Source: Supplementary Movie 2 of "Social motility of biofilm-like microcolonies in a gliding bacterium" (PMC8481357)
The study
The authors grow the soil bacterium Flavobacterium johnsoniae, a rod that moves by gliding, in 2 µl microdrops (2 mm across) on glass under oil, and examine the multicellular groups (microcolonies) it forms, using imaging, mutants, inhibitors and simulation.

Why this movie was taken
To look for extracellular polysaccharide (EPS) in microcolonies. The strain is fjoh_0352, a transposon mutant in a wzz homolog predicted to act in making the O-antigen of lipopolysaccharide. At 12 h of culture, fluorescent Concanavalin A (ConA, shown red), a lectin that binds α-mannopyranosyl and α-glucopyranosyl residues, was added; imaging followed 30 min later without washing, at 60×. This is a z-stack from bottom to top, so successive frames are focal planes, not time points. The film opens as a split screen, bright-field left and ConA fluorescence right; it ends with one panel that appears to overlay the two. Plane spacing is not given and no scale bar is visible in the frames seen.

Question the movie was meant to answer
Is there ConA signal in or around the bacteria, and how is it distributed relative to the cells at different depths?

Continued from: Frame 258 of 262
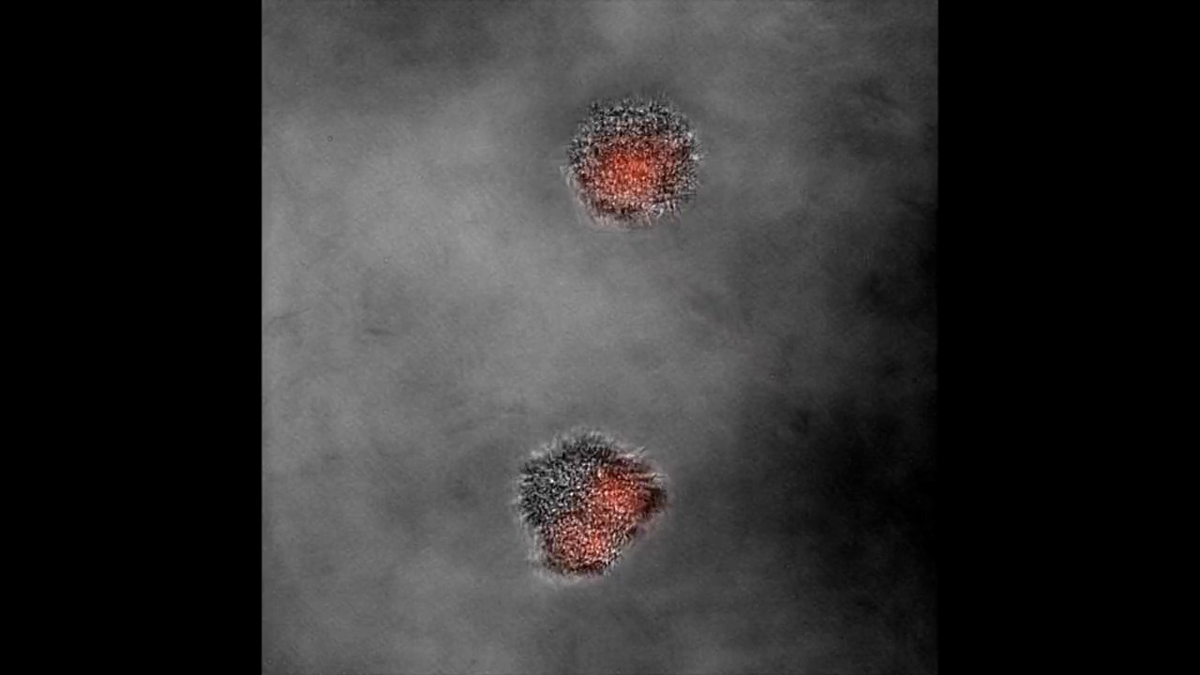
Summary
*Flavobacterium johnsoniae* fjoh_0352 cells live here as scattered rods on glass and as two dense, raised microcolonies holding ConA-binding material. All frames date from about 12.5 h of culture; they step through 22 focal planes, shown first as a split screen and then again as an overlay, so colony growth and secretion were not followed.

At the glass (frames 1–12), separate rods show no detectable ConA signal, both colonies carry a blurred glow, and one small rosette of rods has a faint ConA dot at its hub. Higher up (frames 37–103), the glow resolves into grains, strands and gaps: one main deposit in one colony and two in the other. At the highest plane (frame 127), cells remain sharp as the deposits blur, so cells probably cover them; the colony tops were not reached. The overlay (frames 132–258) places the deposits off-centre, with bristling, unlabelled rim cells around them.

In other work, gliding depends on motor-driven surface adhesins [PMC8986121], which could bring cells together, and the microcolonies are described as self-propelled spheres with an EPS core [PMC10936215]. Locally retained EPS could help hold them, but this movie does not test cohesion.

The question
The movie answers partly. ConA signal is clearly present inside both microcolonies, and none is detectable on separate rods or rim cells (frames 1, 70, 198). It is blurred at the base, grainy and best defined at mid-height, and hazy at the highest plane beneath sharp cells (frames 70, 198, 258). The deposits lie to one side within the cell mass. A trace about ten times dimmer marks the hub of one rosette (frames 7–18).

Whether the sugar lies between cells, on their surfaces or in dead cells is unresolved, because no cell can be matched to the grains. Calling it EPS is therefore an inference, though it agrees with other work. Lectin was not washed out, yet the background is fully black, so a weak coat on single cells could have been cut off by the display. No sugar-competition control appears, and without a parent-strain colony the mutation's effect cannot be judged.

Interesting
A small rosette of rods on the glass radiates from a faint ConA dot (frames 7–18, 138–155). It may be a young microcolony already gathered around sugar, or cells clinging to debris. The dot is certain, its meaning a guess from one cluster. Time-lapse with ConA and a dead-cell stain from the first rosettes onward would show which comes first, sugar or cluster.

One colony holds two separate deposits, each in its own bulge (frames 70, 198). Two groups may have merged, as happens in the authors' companion film of this strain, or one colony may have two secretion sites. The separation is clear; merger is a modest-confidence guess. Time-lapse of mixed, differently labelled strains would test it.

Rim rods point outward and lack detectable ConA signal (frames 70, 198). Rim cells might be newer recruits, or might not retain the sugar. The pattern is clear, its cause uncertain. Tracking labelled newcomers, with live/dead stain and confocal ConA plus mannoside competition, would separate recruitment, dead-cell glycans and non-specific binding.

The single-lobed colony shifts sideways with its deposit by roughly a seventh of its width over frames 70–103, while the other colony moves much less. Cells may drag a mechanically linked matrix. I am fairly confident of the shift, less so of its cause: gliding, flow pushing a loosely attached colony, or simply a leaning shape would all fit. Fixed-plane time-lapse with a gliding inhibitor or motor mutant, and tracer beads for flow, would test it.

